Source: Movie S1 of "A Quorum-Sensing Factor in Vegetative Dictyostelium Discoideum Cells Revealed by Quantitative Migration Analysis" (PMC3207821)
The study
The authors use multisite time-lapse microscopy and automated tracking of cell centroids to measure spontaneous migration of vegetative (growing, not starved) Dictyostelium discoideum amoebae, strain DH1, on glass, under different cell densities and medium conditions.

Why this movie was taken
It illustrates the image-processing step, in which recorded images are binarized with a custom ImageJ macro before positions, size and orientation are extracted. Typical cells in nutrient medium (HL5) are filmed with a 4x objective in transmitted light (phase contrast according to the methods; a related figure legend says bright field). There is no fluorescent marker. Three panels appear to show the same field: left, the raw grey image; middle, the image with detected cell contours overlaid; right, the binary image, cells black on white. One frame every 30 s; printed clock 0.0 to 47.0 min. Scale bar 20 µm. The cell density and exact medium history of this clip are not stated.

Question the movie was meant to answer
How do the detected outlines and binary shapes compare with the cells in the raw images, and how do the cells' positions and shapes behave over time?

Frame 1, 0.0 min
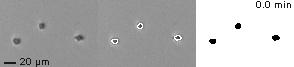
Three vegetative Dictyostelium amoebae sit on glass in nutrient medium, each a single crawling cell about 10 to 15 µm across. From other work, such cells move by polymerising actin beneath the membrane to push out pseudopods, gripping the substrate, and contracting the rear with myosin II. New pseudopods keep forming and competing even without an attractant, so a cell tends to persist briefly in one direction and then turn. Growing cells are typically less polarised than starved ones, which switch on cAMP chemotaxis and stream together. The experiment therefore probes spontaneous motility, reducing each cell to a centroid, an area and an orientation.

At the start, the cells are separate, roughly 50 µm or more from their nearest neighbours, so none is in contact. The right-hand cell is drawn out with tapered ends, which probably reflects protrusions or adhesion at its edges; the upper cell is compact and the left one slightly broadened. None shows an obvious front, and a single frame cannot say who is moving. Each cell body has one matching contour and one binary shape, so position and gross elongation are captured, but at 4x thin pseudopods or filopodia would be lost in the coarse outline.

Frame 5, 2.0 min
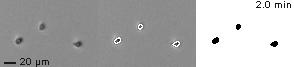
The three amoebae are crawling independently, as expected if each cell's own cytoskeleton drives its motility. The right-hand cell travels roughly 10 µm in 2 min, about one cell length, in steps of 2 to 3 µm. The left cell advances only about 4 to 5 µm, slightly more of it in the second minute and roughly toward the right-hand cell's side of the field, while the upper cell barely shifts but keeps changing outline. Such different paths are not what a shared stage drift would give, though a small shared shift could hide within them.

The right-hand cell moves almost perpendicular to its initial long axis, so its two tapered ends did not mark a front and rear. It first becomes more compact, then broadens and draws out a point on the side facing the left cell, toward which its path begins to bend slightly. That point is probably a new actin-driven pseudopod, though a lingering adhesion could also hold out a tip. The binary shapes follow these gross changes, but their orientation alone does not give the direction of travel.

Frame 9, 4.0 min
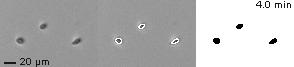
The right-hand amoeba abandons one pseudopod and favours another, the kind of self-generated turn expected without an imposed cue. From 2.0 to 3.0 min its point facing the left cell advances about 4 to 5 µm while the opposite end draws in, so the point was a true protrusion rather than merely a lingering adhesion. Then that opposite end pushes out, stretching the cell to roughly 17 µm at 3.5 min, and the first tip retracts and the body shortens by 4.0 min. Its centroid therefore moves only about 5 µm net, less than before, although the cell was remodelling throughout. Competition between actin-rich fronts, with myosin II pulling in the loser, would probably explain this.

The upper cell elongates and swings its long axis while shifting only about 2 µm; the left cell rounds up and creeps a similar distance, so its earlier advance has slowed. Shape thus records activity that net displacement misses.

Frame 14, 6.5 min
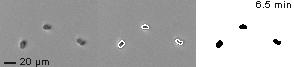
The left and right-hand amoebae both reorient by building a new front on a different side of the body, then moving mass into it. The left cell stretches by 4.5 min, rounds up at 5.5 min, and at 6.0 min extends a small tip pointing away from the upper cell; by 6.5 min the body has shifted a few micrometres that way. The right-hand cell stays compact from 4.5 to 5.5 min, then pushes out a narrow tip on its side away from the left cell, which thickens into a broad lobe within 30 s. Its long axis thus turns by well over 45°. Actin probably drives each tip, with cytoplasm flowing in behind; the waist between lobes is not evidence of division.

The upper cell compacts, then elongates again. All three centroids also move the same way sideways by about 4 to 6 µm, spread over several small steps, so stage repositioning probably contributes; it cannot explain these separate reshapings.

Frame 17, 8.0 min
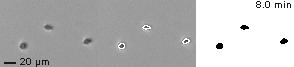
The right-hand amoeba now commits to one front and crawls through a full cycle of extension and retraction, moving about 11 µm away from the left cell in 1.5 min. By 7.0 min a narrow pseudopod has stretched it to about 17 µm from the side that had just lobed, while its rear has barely moved. By 7.5 min the rear has drawn in about 5 µm as the front slows, and the cell ends compact after both edges advance together. Actin probably pushed the tip out, and myosin II contraction with release of rear adhesions brought the body after it. The new tip also swung the long axis by roughly 40°, so heading followed the protrusion rather than the earlier shape.

The left cell moves about 3 to 4 µm away from the upper cell, mostly before 7.0 min, then rounds up. The upper cell creeps about 2 µm and tapers slightly. With the other two shifting so little, drift cannot explain the right-hand cell's run.

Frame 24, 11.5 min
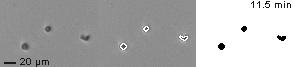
The right-hand amoeba ends its run, repolarises and crawls back toward the other two cells. It stays compact through 9.0 min after at most a small further advance. By 10.0 min its long axis has swung and a blunt lobe faces the left cell; by 11.0 min this has narrowed into an arm on a body about 15 µm long. At 11.5 min the arm points toward the upper cell's side, and a second lobe projects the same way from the other end, leaving a notch between them. These are probably two actin-driven fronts sharing one body, and one may later be withdrawn. The centroid moves about 8 µm after 9.0 min. A turn toward neighbours does not by itself show attraction.

The upper cell swings its long axis, then rounds up after 10.5 min; the left cell also becomes rounder. Each shifts only about 3 µm, and in different directions, consistent with weakly polarised activity. The outline captures the notch, but a single orientation angle could not represent two fronts.

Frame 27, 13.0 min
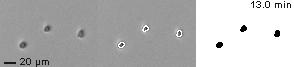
The right-hand amoeba resolves its two-front state: the arm nearer the other cells wins, the far lobe is withdrawn, and the body follows, travelling roughly 10 µm in 1.5 min. By 12.0 min the winning arm has swollen into a broad lobe and the notch has largely filled in, suggesting that cytoplasm has shifted forward. At 12.5 min this lobe raises a new tip to one side while the far end shortens; by 13.0 min that end has been absorbed into a compact body, its long axis swung by nearly 90° since 12.0 min. Actin probably sustains the winning front while myosin II contraction and adhesion release draw in the loser.

The cell ends about 8 µm closer to the upper cell, but its new long axis lies almost across the line joining them, so this looks more like wandering than attraction.

The left cell creeps about 4 µm away from the right-hand one, mostly by 12.5 min, then elongates slightly. The upper cell barely moves but bulges toward the left cell at 13.0 min, perhaps a small new protrusion.

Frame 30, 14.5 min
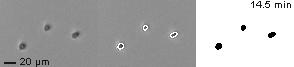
The right-hand amoeba keeps its heading toward the other two cells by pushing out a new front and pulling its body in after it, covering about 9 µm in 1.5 min. The pseudopod grows from a small corner already present on the compact cell at 13.0 min: within 30 s its tip advances about 5 µm while the rear hardly moves, stretching the cell to roughly 16 µm. By 14.0 min the rear is catching up, and by 14.5 min the narrow front has swollen into a broad lobe and the body has shortened. Actin probably drives the tip, with rear contraction helping move cytoplasm into it. Body and pseudopod overlap in time, so the centroid advances quite evenly, 3 to 4 µm per frame, despite the changing shape.

The upper cell's bulge has flattened by 13.5 min, so that protrusion, if real, was abandoned. The left cell rounds up and shifts 2 to 3 µm; the upper cell shifts only about 1.5 µm, in a different direction.

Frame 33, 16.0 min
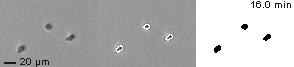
The right-hand amoeba is still running and starts a second extension cycle in nearly the same direction, so its polarity has outlasted the first pseudopod. By 15.0 min its rear draws in about 5 µm and the body becomes compact, with a small tip already at the front. That tip grows about 7 µm in the next 30 s, stretching the cell to roughly 17 µm, then stalls by 16.0 min while the rear creeps forward. The centroid covers about 9 to 10 µm, but only about 1 µm in the last step. Probably actin growth at the front has paused while myosin II helps bring up the rear.

The left cell also protrudes before it moves: a point appears by 15.0 min on the side facing away from the upper cell, and most of its roughly 5 µm shift comes after 15.5 min. The upper cell reshapes into changing lobes and creeps about 3 µm the opposite way, so shared drift cannot explain both.

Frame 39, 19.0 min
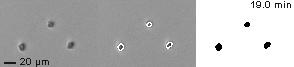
The right-hand amoeba turns its run by replacing its front, then travels about 13 µm on a new course that widens its gap to the upper cell from about 42 to 48 µm. The front that stalled at 16.0 min makes no further headway. Beside it a corner appears by 16.5 min and becomes a tapered tip by 17.0 min, although the centroid has moved only about 2 µm. The tip then advances about 5 µm in 30 s and swells into a lobe by 18.0 min, while the rear draws in by 3 to 4 µm per frame. The cell shortens, and by 19.0 min it has nearly paused with its axis swung again. Actin growth has probably shifted to a neighbouring patch of cortex, with rear contraction completing the turn. Leaving the upper cell's vicinity further weakens the case for attraction.

The left cell stays nearly still until 17.5 min, then rounds up and moves about 5 to 6 µm back toward the upper cell's side, undoing its recent advance. The upper cell reshapes and creeps a similar distance away from the left cell. A small shared shift may add to both movements, but cannot explain the right-hand cell's opposite course.

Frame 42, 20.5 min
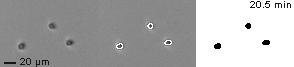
The right-hand amoeba ends its pause by building a front on a new side and doubles back toward the upper cell, covering about 5 µm. It first loses its oblique shape by 19.5 min with almost no net movement. By 20.0 min a small knobbed tip has advanced about 3 µm on the side facing the other two cells. The knob is then absorbed, and the body, still about 14 µm long, moves mostly across its long axis as the edge farthest from the upper cell draws in. This is probably actin-driven spreading along a broad flank plus rear contraction, so orientation again misreports heading.

The upper cell raises a small point facing the right-hand cell by 20.0 min, then shifts about 3 µm that way. In the raw image, this edge already looks extended at 19.5 min, but the contour partly misses it, so thresholding probably delayed its detection. The gap has narrowed to about 40 µm; with the earlier reversals, chance remains likelier than attraction. The left cell swings its axis, then compacts, creeping only 2 to 3 µm.

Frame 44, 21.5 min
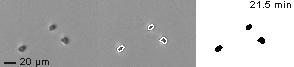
The right-hand amoeba speeds up along the heading it chose after its pause, crawling about 9 µm toward the side of the other two cells in 1 min. Its rear leads the cycle. By 21.0 min the far edge has drawn in about 5 µm and the body is compact, with a small corner at its front. That edge then advances about 5 µm and tapers into a tip by 21.5 min, ahead of a broad rear. Myosin II contraction probably brought the body up before actin growth renewed the protrusion. The gap to the upper cell shrinks to about 30 µm centre to centre, but the tip points past that cell, so this approach still fits persistent wandering.

The upper cell loses its small point, then elongates across the line to the approaching cell. The left cell stretches toward the upper cell's side. Most of their 2 to 5 µm displacement is a shared early step, possibly partly drift, so their reshaping is better evidence of activity.

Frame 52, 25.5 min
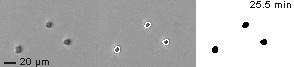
The right-hand amoeba abandons the front it was following, so its run ends in a turn without touching the upper cell; their closest approach is about 27 µm centre to centre at 22.5 min. It keeps stretching along that front until 23.0 min, but within the next 30 s the leading arm draws in by about 5 µm while the opposite flank holds still, so this is retraction rather than advance. The body swings its long axis by about 50° by 24.0 min, though not into line with the upper cell. By 24.5 min its end farther from the upper cell has drawn out into a short lobe, probably a new pseudopod or a tail left by the old arm. That lobe is gone by 25.0 min as the body rounds up and jumps about 3 to 4 µm away from the left cell, ending with only a small point on its former leading side. Probably actin growth failed to sustain either extension and myosin II contraction withdrew them.

The left cell completes a clearer cycle: it elongates to roughly 16 µm by 23.0 min, moves about 6 µm away from the upper cell, then shortens.

The upper cell reshapes in place until 24.0 min, then crawls about 6 µm away from the right-hand cell. Their gap reopens to about 42 µm, again unlike sustained attraction; one parting cannot show repulsion.

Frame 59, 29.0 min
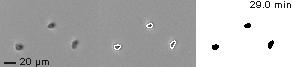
The right-hand amoeba converts its brief retreat into a run away from both other cells, covering about 12 µm while its polarity is rebuilt. Its point facing the left cell recedes as a taper advances on the opposite end by 26.0 min, so the cell has swapped front for rear. By 27.0 min a new lobe appears at the side facing away from the upper cell; it extends about 5 µm by 28.0 min, swinging the long axis by nearly 90°. Most steps are 1 to 2 µm, but the body moves about 4 µm between 27.0 and 27.5 min, as this lobe grows and the edge behind it draws in. The notch outlined at 28.5 min has filled by 29.0 min, when the body is about 16 µm long and lies largely across its path. Actin is probably pushing several places on a broad leading flank while the trailing edge contracts, though thresholding may exaggerate the notch, since faint cell material seems to lie there.

The left cell creeps about 4 µm toward the upper cell's side, mostly by 27.0 min. The upper cell raises and loses a small point, shifting about 4 µm. Its gap to the right-hand cell widens to about 50 µm, with no sign of sustained attraction.

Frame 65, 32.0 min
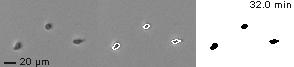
The right-hand amoeba turns by swinging its front, then stalls with its new polarity held. From 29.0 to 30.0 min its lower end draws in by 3 to 4 µm per frame while the end facing away from the left cell advances, turning the long axis by about 50°. The centroid moves roughly 8 µm by 31.0 min, with the body now aligned with its heading, then almost stops. By 32.0 min the leading part has thinned into a narrow process, with the cell about 17 µm long and its rear not following. Rear contraction probably completed the turn, but rear adhesions may now hold the body; the process could be a new pseudopod or the remnant of a shrinking lobe.

The upper cell extends toward the left cell's side by 30.5 min, then compacts about 5 µm that way, a slow protrude-and-follow cycle. The left cell lingers until 31.0 min, then elongates, swings its axis and shifts 4 to 5 µm, though a small shared late shift may contribute.

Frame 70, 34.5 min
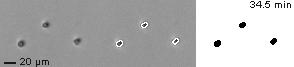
The right-hand amoeba loses the polarity it kept through its stall, and spends this interval switching fronts without travelling. By 32.5 min it has pulled in the narrow process, so that extension failed or was a shrinking remnant, and a small arm appears on the opposite end, facing the left cell. The cell rounds up about 3 µm that way by 33.0 min, jumps back about 4 µm by 33.5 min, then partly returns and ends compact and oblique, with almost no net displacement. Competing actin-driven fronts probably each win only briefly.

The left cell does the opposite: it withdraws its trailing lobe within 30 s, rounds up, then creeps steadily about 7 µm toward the upper cell's side, with no long pseudopod visible. Rear contraction probably starts this, and broad, short protrusions may sustain it. The upper cell extends a tip toward the left cell at 33.5 min and follows it, moving about 4 µm overall, so their gap narrows to about 52 µm. One approach does not show attraction.

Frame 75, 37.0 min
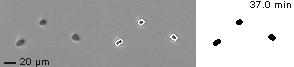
The right-hand amoeba ends its indecision: one arm outlasts its competitor, and the body eventually moves to that side, about 7 µm net. At 35.0 min a tapered arm faces the other two cells beside the older lower corner. That corner is gone by 35.5 min, while the arm stretches the cell to about 17 µm. By 36.5 min the thinned arm has shortened about 3 µm, yet the raw image shows a faint, broader front already spreading from its base toward the upper cell's side, beyond the detected contour, with the opposite end still in place. Only then does the rear draw in about 5 µm and the body shift into this broader front, giving most of the displacement in 30 s. Protrusion therefore preceded release of the rear: probably actin growth widened the front, and rear adhesions held the body until they gave way under myosin II contraction.

The upper cell instead glides about 7 µm, away from the right-hand cell, while staying nearly round, probably using short, broad protrusions; their gap stays near 60 µm. The left cell swings its axis and elongates after 36.0 min, shifting only about 2 µm.

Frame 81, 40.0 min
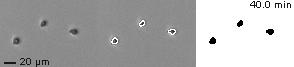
The right-hand amoeba again tries one front, drops it, and travels only after building another, covering about 10 µm net. Its long axis swings by nearly 60° by 37.5 min, and a lobe facing away from the other cells stretches it to about 16 µm by 38.0 min. Over the next minute that lobe subsides, the centroid staying almost still, and at 39.0 min a pointed tip emerges on the opposite end. The body then broadens behind it and moves about 8 µm in 1 min, ending compact with a blunt lobe. Actin growth probably shifted between opposite ends before rear contraction brought the body along. This last run heads roughly toward the upper cell and cuts the gap from about 60 to 52 µm; after so many earlier partings, one approach is still better explained by wandering than by targeting.

The left cell extends a taper facing away from the right-hand cell by 38.5 min, then follows it about 7 µm and rounds up. The upper cell reshapes, shifting only 2 to 3 µm.

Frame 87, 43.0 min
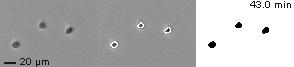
The right-hand amoeba keeps remodelling without travelling, then relocates in a single step. Its blunt lobe is reabsorbed by 41.0 min, and a small tip raised at the opposite, far corner by 41.5 min is gone 30 s later, so neither front carries the cell more than about 3 µm. The cell becomes compact and oblique by 42.5 min, then shifts about 5 µm toward the upper cell's side by 43.0 min without lengthening. Rear adhesions probably released while a broad front advanced, though 30 s sampling could miss a brief pseudopod. The other cells do not share this step, so drift cannot explain it.

The left cell shows the clearer protrude-and-follow cycle: by 41.0 min a taper extends away from the upper cell, and the body then moves into it, rounding up after about 6 to 7 µm. Actin-driven extension followed by rear contraction would fit this. The upper cell narrows at 40.5 min, creeps about 4 µm toward the left cell's side, mostly by 41.0 min, then rounds up and nearly stops.

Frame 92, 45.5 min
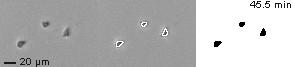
The right-hand amoeba now turns by splitting its leading edge, stretching along one part of it and shifting its mass that way. It is nearly still until 44.0 min; by 44.5 min its side facing the left cell is notched between two small lobes. By 45.0 min the lower lobe has drawn the cell out to about 19 µm, with a narrow waist. By 45.5 min that end is broad and the opposite end has tapered and drawn in. Cytoplasm has probably flowed into an actin-driven front as myosin II contracts the rear, so this taper marks the tail. The centroid shifts only about 5 µm.

The left cell travels farther, about 9 µm toward the right-hand cell's side. Its front extends by 43.5 min and pauses with its rear fixed; then both ends jump about 5 µm by 44.5 min, suggesting sudden adhesion release. A brief front waist fills by 45.5 min.

The upper cell glides about 6 µm while compact. The gaps narrow, but one convergence after many partings does not show attraction.

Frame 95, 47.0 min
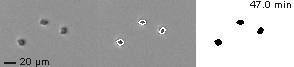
The right-hand amoeba rounds up and loses any clear front, rather than following either of its ends. Its taper edges forward by only about 2 µm by 46.0 min, no more than the other cells' shared shift allows, then fills out as the broad lower end draws in 3 to 4 µm by 46.5 min. Cortical contraction has probably moved cytoplasm out of the lobe that looked like the winning front, evening out the cell. It shifts about 5 to 6 µm overall; the others share a part of roughly 3 µm along its length, but not its sideways movement of about 4 µm toward the left cell's side, which is therefore probably its own.

The upper cell stretches from about 11 to 14 µm by 46.5 min. In the raw image it already has a faint horn facing away from the right-hand cell by 46.0 min, which the contour misses; its body then moves that way, probably an actin-driven front with a contracting rear. The left cell holds its lobe until 46.0 min, then moves into it and rounds up.

All three remain separate at the end, about 37 µm apart at the closest, after repeated independent turns. These paths fit spontaneous wandering; the outlines capture position and gross shape, but not fine protrusions or front–rear identity.

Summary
Each vegetative amoeba moves itself: from other work, actin pushes out pseudopods, adhesions grip the glass and myosin II contracts the rear. The three cells wander separately for 47 min, without contact, division or streaming. The right-hand cell is the most mobile. It runs away from the left cell (6.5–8.0 min), stretching before its rear follows, then carries two competing lobes at 11.5 min and resolves them by 13.0 min. It persists through successive extensions (13.0–16.0 min), turns by replacing its front (16.0–19.0 min), and comes within about 27 µm of the upper cell at 22.5 min before withdrawing its leading arm and retreating. Later it often remodels without travelling (32.0–34.5, 40.0–42.5 min). It ends about 28 µm from its start, after a path of about 150 µm sampled every 2 min. The left and upper cells creep, round up and protrude intermittently. They stray up to 18 µm but end only about 9 and 7 µm from their starts. Small shared shifts are probably partly stage drift.

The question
This movie answers it partly. For position and gross shape, the match is good: each cell keeps one contour and one binary body, and even the two-lobed shape at 11.5 min is captured. Fine structure is less reliable: the contour misses part of the upper cell's edge at 19.5 min and a faint spreading front of the right-hand cell at 36.5 min, and at 28.5 min it may exaggerate a notch. Orientation is a poor guide to heading: in about 30% of the right-hand cell's clear 30 s steps it moved more than 45° off its long axis, and the masks do not identify front or rear. Over time, positions trace irregular wandering with brief persistent runs, while shapes alternate between stretched and compact. Without ground-truth outlines, and with only three cells, neither segmentation error nor population motility can be measured.

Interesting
First, the right-hand cell's net displacement is three to four times its neighbours', though its mean speed is less than double theirs (about 4.6 against 3.0 and 2.4 µm/min, each slightly inflated by jitter). All three lie within one standard deviation of a published mean for vegetative cells, 4.0 ± 2.0 µm/min [PMC2581918]. In the study's companion movie, the slow population moves at about 3 µm/min and the fast one at about 7.7 µm/min. The difference could therefore be ordinary cell-to-cell spread, or reflect cell-cycle stage, adhesion strength or stable individuality. Tracking many cells through division with a cell-cycle marker, alongside adhesion measurements, would test this.

Second, cells sometimes stretch or pause with the rear fixed, then jump (36.5–37.0, 43.5–44.5 min). Sudden adhesion release could limit speed. I am moderately sure of the pattern, less of the mechanism: pseudopods of starved cells grow for only about 13 s on average [PMC2668753], so 30 s sampling could miss many. Fast interference reflection or traction-force imaging, with myosin II-null cells for comparison, would test it.

Third, many fronts fail: an arm is withdrawn at 23.0–23.5 min, and a lobe is dropped for a tip at the opposite end at 38.0–39.0 min. Growing cells may hold polarity weakly, letting cortical patches compete. Front switching is well supported here, its cause is not. Imaging LifeAct and myosin II reporters in growing and starved cells would show whether actin relocates before the shape changes.

